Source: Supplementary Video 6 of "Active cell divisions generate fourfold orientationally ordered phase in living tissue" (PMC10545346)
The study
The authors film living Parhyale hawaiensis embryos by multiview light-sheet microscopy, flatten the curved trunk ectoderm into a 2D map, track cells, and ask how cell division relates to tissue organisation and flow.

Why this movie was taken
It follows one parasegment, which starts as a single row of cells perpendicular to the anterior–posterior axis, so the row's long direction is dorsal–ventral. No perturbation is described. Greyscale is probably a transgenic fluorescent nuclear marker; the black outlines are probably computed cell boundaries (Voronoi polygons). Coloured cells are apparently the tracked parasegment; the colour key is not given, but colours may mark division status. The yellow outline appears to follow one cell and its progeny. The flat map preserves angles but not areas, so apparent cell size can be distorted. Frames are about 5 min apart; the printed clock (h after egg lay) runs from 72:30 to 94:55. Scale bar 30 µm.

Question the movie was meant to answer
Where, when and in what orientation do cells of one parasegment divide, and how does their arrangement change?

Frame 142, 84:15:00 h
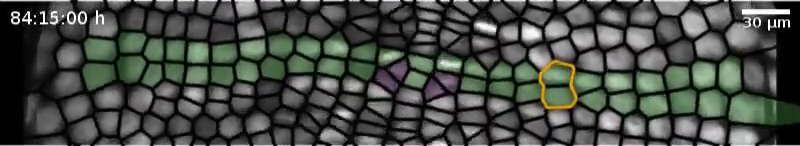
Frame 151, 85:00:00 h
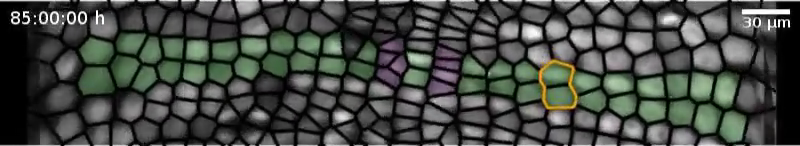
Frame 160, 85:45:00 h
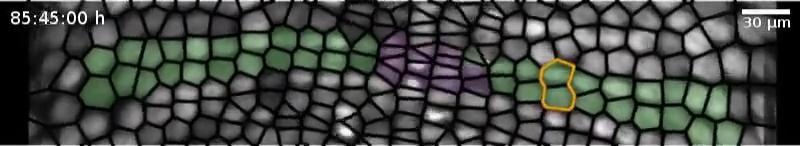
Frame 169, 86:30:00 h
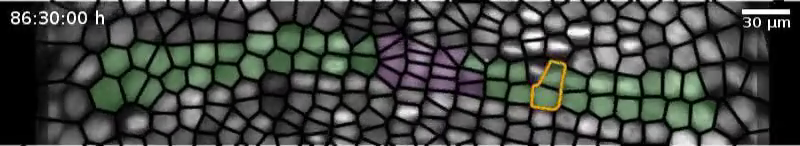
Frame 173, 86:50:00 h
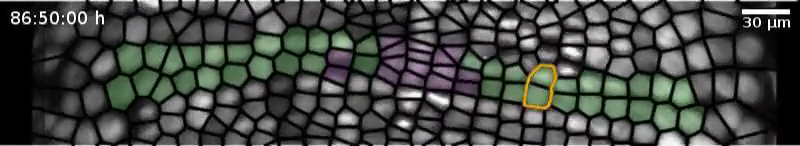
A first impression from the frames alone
Same-rank neighbours from different clones divide closer in time than sister cells do. In the two columns flanking the probable midline, the posterior cells split at about 83:40 and 83:50, and their anterior sisters at about 84:20 and 84:30. Each rank is therefore matched to within 10 min, while sisters differ by 40 min. The same pattern returns laterally. Two adjacent posterior cells beside the outlined clone hold parallel plates at 90:50 while their sisters wait, and on the opposite flank posterior cells divide by 89:30 and anterior ones by 90:45. Sister cells usually share cycle timing, so a rank-wide signal may override lineage, for example AP patterning or coupling between lateral neighbours. Exceptions exist (midline column, outlined clone), so this is a statistical hypothesis.

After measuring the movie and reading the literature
Posterior sisters often lead near the midline
In one row of a crustacean embryo, posterior cells beside the midline divided before their anterior sisters in 7 of 8 columns (one tie), as earlier work reported, but across all 24 columns neighbours of the same rank were not reliably more in step than sisters.

The main test went against the idea. Each ectodermal row of Parhyale divides twice along the anterior-posterior axis: one cell gives an anterior ab and a posterior cd sister, and each divides again. The first reader proposed that in the second round same-rank cells of different clones are more synchronous than sisters, perhaps because a rank-wide signal overrides lineage. Swapping sisters' ranks at random within columns, which preserves the medial-lateral wave, gives p=0.35 over 24 columns.

The quoted examples are seen. Colour switches coincide with visible mitoses. Beside the midline the posterior cells divide at frames 135 and 137, their sisters at 143 and 145. Laterally, posterior pairs at 222/223 and 204/205 precede sisters at 247/255 and 219/220.

They do not represent the row. Mean differences are 73 min for sisters, 86 for same-rank neighbours and 90 for diagonals. The medians (75, 67.5, 72.5) lean slightly the other way. After detrending, same-rank correlation is below sister correlation, though sister similarity also disappears under quadratic detrending. Very close same-rank pairs are in slight excess, 7 of 46 against 2 of 46 diagonals (p=0.06), but not at 30 min. One parasegment cannot exclude a weak effect, and columns were assigned by eye.

What remains is narrower. In columns 1-4 on each side, the posterior sister leads in 7 of 8 columns with one tie, by 59 min on average. I chose that window afterwards; corrected for scanning window sizes, p=0.039. Over the whole row the lead is 14 of 24 and not significant (p=0.21). The midline is reversed by 20 min, the outlined clone by nearly three hours. By eye, the next anterior parasegment has one leading posterior cell and an anterior-first midline. No other opened movie gave an independent count.

This lead is known. Wolff et al. state that cd cells are slightly ahead of their ab sisters, citing Scholtz 1990, and that lateral order varies. The source paper fits ab and cd as separate second waves, with cd earlier, in Fig. 3e and S11B. Figs S21-S23 pool ranks. I found no sister-against-neighbour comparison.

The cause is untested. Columns early or late for their position in round one tend to stay so in round two for anterior daughters (r=0.65-0.69) but not significantly for posterior ones (0.29-0.34). This hint of an inherited start time is post hoc and from one parasegment. The authors' tracks across parasegments and both embryos could test it.

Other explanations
(1) Rank-wide signal or lateral coupling that overrides lineage: about 10%. For: 7/46 same-rank against 2/46 diagonal near-coincidences (p=0.06), lower raw median than sisters, p=0.07 within 8 columns. Against: p=0.35 over the row, residual correlations lower than for sisters, no clustering along the row of which sister leads (10 agreements, 10.0 expected). One parasegment has little power against a weak effect. (2) Chance pairing within a noisy wave (residual SD 62-83 min): about 15%, and probably part of the lateral examples. (3) Display or tracking artefact: unlikely, as paired plates and telophases are visible at the colour switches, though column assignment was by eye. (4) Local mechanics: not tested here; the paper's Figs S21-S23 average fields over the cell cycle and conclude timing is not predicted by them, without separating ranks.

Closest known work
PMC5929908 (Wolff et al. 2018; opened; its Fig. 5 not viewed): in Parhyale, cd cells are "slightly more advanced temporally compared to their anterior ab sister cells", credited to Scholtz 1990 (not read), and lateral order varies between limbs (cd8/9 before cd7 in one limb only). Same: direction of offset, medial-to-lateral wave, irregular lateral order. Left over: only the per-column numbers, the midline reversal and the negative same-rank test. PMC10545346 (source, opened): separate ab and cd waves. PMC7018508 (title and opening only): cell-cycle correlations within generations in cultured cells.

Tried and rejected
Mean-difference, rank-swap and detrended tests of same-rank synchrony: no support. Near-coincidence: p=0.06 at 5-15 min, gone at 30 min. Left-right mirror cells: same-rank median 75 min, opposite-rank 50, so no bilateral rank timing. Clustering of which sister leads: none. Posterior-first over the whole row: not significant (p=0.21). Sister synchrony: not robust to quadratic detrending (p=0.43). Column memory in posterior daughters: weak. Search for preserved division order between mitotic waves: nothing close. Not run: other parasegments and the second embryo, which need the authors' tracks. Order of work: source text was opened alongside the first measurements, and checks were run after reading the literature.

